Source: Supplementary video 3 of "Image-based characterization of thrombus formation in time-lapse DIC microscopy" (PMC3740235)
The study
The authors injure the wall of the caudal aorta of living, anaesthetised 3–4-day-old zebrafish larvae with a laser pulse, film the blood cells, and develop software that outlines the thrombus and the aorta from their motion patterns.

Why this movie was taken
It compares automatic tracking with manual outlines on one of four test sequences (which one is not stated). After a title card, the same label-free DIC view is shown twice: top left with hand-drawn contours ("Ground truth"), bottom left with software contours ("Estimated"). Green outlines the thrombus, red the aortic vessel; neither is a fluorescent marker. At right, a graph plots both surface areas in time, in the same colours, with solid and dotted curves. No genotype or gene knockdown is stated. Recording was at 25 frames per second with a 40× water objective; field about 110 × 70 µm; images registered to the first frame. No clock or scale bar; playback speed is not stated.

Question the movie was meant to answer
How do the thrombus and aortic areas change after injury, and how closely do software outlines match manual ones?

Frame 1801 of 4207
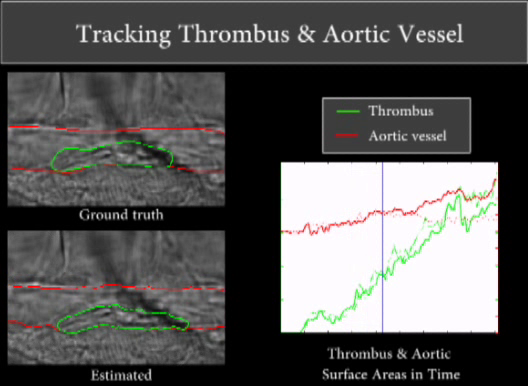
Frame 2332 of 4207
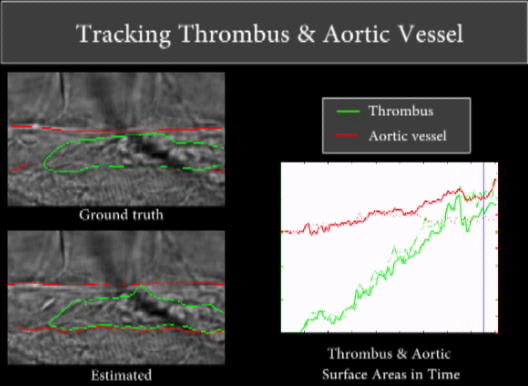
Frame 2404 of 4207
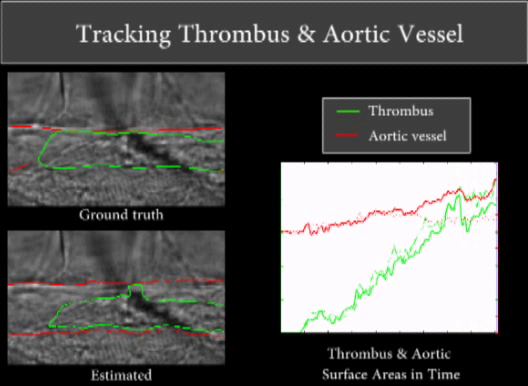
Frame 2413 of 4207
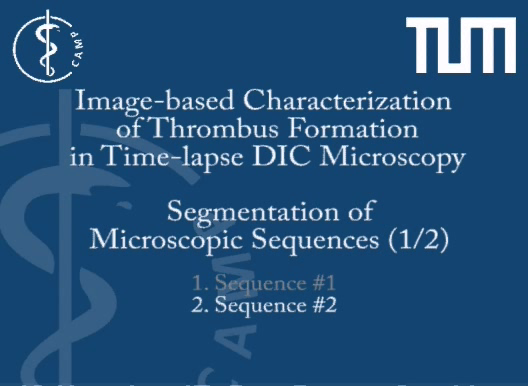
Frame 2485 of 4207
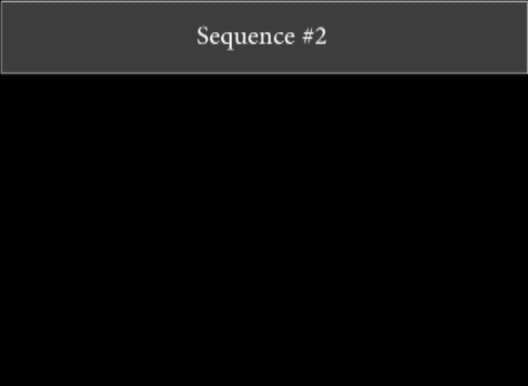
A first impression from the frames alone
The late software dip may contain real loss or clearing of loosely held cells. My earlier notes treated the solid-curve dip near 2155-2243 mainly as tracking error. The two passes can be aligned by the arrest of the side vessel (665-713 raw, 1833-1873 replay), which gives an offset of roughly 1160-1170 frames. On that alignment, the software contour that stops short at 2243 falls at about raw frame 1083. There, elongated bodies beyond the band, conspicuous through 905, had largely gone and streaks ran near the notochord-side wall. Refractile bodies are back at 1171, and the software clot again reaches the field edge by 2282. The motion-based outline may therefore have registered a partial clearing and refilling that the smoother manual outline mostly ignored. The preceding spike across the notochord-side wall still looks like error, so the height of the fall is exaggerated.

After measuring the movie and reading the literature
Part of a growing clot abruptly rearranged
In one fish larva, cells held in the far part of a growing clot were displaced within about a second, just when the computer's clot area dipped, so the dip is not only a tracking mistake; whether the cells left, and whether the gap refilled, was not shown.

What is not shown comes first. No cell was seen leaving the clot, because stored frames are 8 apart; blind redrawing was not possible; and measured refilling of the upper lumen failed its test. This is one event in one larva.

Late in the first sequence the software's clot area falls and recovers while the manual area stays nearly flat. Matching the raw and replay passes gives an offset of 1168 frames, so the fall at replay 2201-2249 is raw 1034-1082. Beyond the oblique band the raw images show rounded cells held until 1049, disturbed at 1057, displaced at 1065-1073, and followed by a thinner lower layer.

Measurement agrees that the held cells changed abruptly. In the lower lumen, frames up to 1049 match a pre-event template, the three frames 1057-1073 match neither template, and all 17 frames from 1089 to 1217 match the new one. That duration makes heartbeat aliasing unlikely. Persistence falls in 18 of 18 boxes beyond the band and in none of 3 upstream boxes. The core and the static tissue hold, which argues against focus or drift. It is also the only fall in the software's middle and far area during the clotted period; the left part does not shrink.

Several results limit the claim. The manual area changes by only -88 pixels at the event, though its outline steps down briefly beyond the band. The upper lumen was only modestly more persistent than flowing blood beforehand, its contrast rose in the event, and it was not steadier late on: 7 of 9 boxes were lower. A similar change near raw 950 accompanied an area gain, so turnover alone does not predict area. The cells of raw 905 were already replaced by then. The new lower layer partly resembles the old one, so compaction remains a strong alternative to loss. The peak before the fall is not inflated; the false spur belongs to an earlier peak.

Elsewhere, 1 of 3 sequences shows a comparable fall: in Seq. 4 both outlines lose about 30%. Seq. 3 has a smaller dip, not inspected in its images; Seq. 2 has none in the software curve.

The paper plots these falls (Figs 13c, 16c) without discussing them in the text read. Partial shedding from laser thrombi and a loose shell around a firm core are known in mice. The remaining point is modest: here disagreement between software and manual area reflects a real rearrangement, of unknown cause, more than software failure.

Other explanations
1. Pure tracking error: about 10%. For: backward propagation, 2.5 fps with interpolation, wall-crossing spurs, manual area almost flat at the event (-88). Against: 18 of 18 boxes change at that time, and it is the only far-part area fall in the clotted period; manual outline steps down beyond the band at 2233-2241.
2. Real rearrangement with compaction or movement out of the plane and little loss: about 35-40%. For: post-event lower layer still resembles the pre-event one (0.31; 0.21-0.62), brighter thinner layer. Against: little beyond the complete mismatch during 1057-1073. Not separated from real loss.
3. Focus, drift or registration: under 3% (static tissue 0.99, core unchanged, jitter <=0.35 px).
4. Heartbeat aliasing: under 3%. Beat period was not measured, but the new arrangement holds in 17 of 17 frames over ~5 s.
5. Misaligned passes: excluded by a check.

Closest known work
Nearest: PMC6899896 (opened in passages): mouse laser injury; counts emboli above 25% of maximal thrombus size and mentions normal shedding in the model. Same: abrupt partial loss from a laser thrombus. Differs: mouse, fluorescence; there detachment is counted, here it is not shown.
PMC10771506 (opened in passages): mouse arteriole clots with packed core and looser shell; embolisation as a discrete rapid change of volume. Same: stable core, labile outer part. Differs: mouse, fluorescence and modelling.
PMC3388482 (opened in passages): review of zebrafish thrombocyte assays, including time to dissolution and surface area; no partial loss in passages read.
PMC7826895 (abstract only): zebrafish venous laser injury.
PMC3740235 (source): plots the dip without discussing it in the text read.
Left as new: only that this plotted, undiscussed dip coincides with a visible rearrangement that the manual area barely registers.

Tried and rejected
First lumen boxes were too high and took in tissue; redone, with 18 placements tested. Closing-and-filling of contours failed on broken outlines; replaced by column-wise edges, which still leave gaps (manual 2065-2073, 2177), so the 34% manual fall given for Seq. 1 in a check is a gap and not used. A persistence map without baseline subtraction is saturated by static background. Turnover against software far-part area change gave r = 0.62 and against manual r = -0.03 over 49 overlapping windows; the overlap and the single event make this descriptive only. My first version called refilling and renewal of cells supported; the upper-lumen test did not bear that out. Intermediate frames are unavailable, and blind redrawing could not be done.

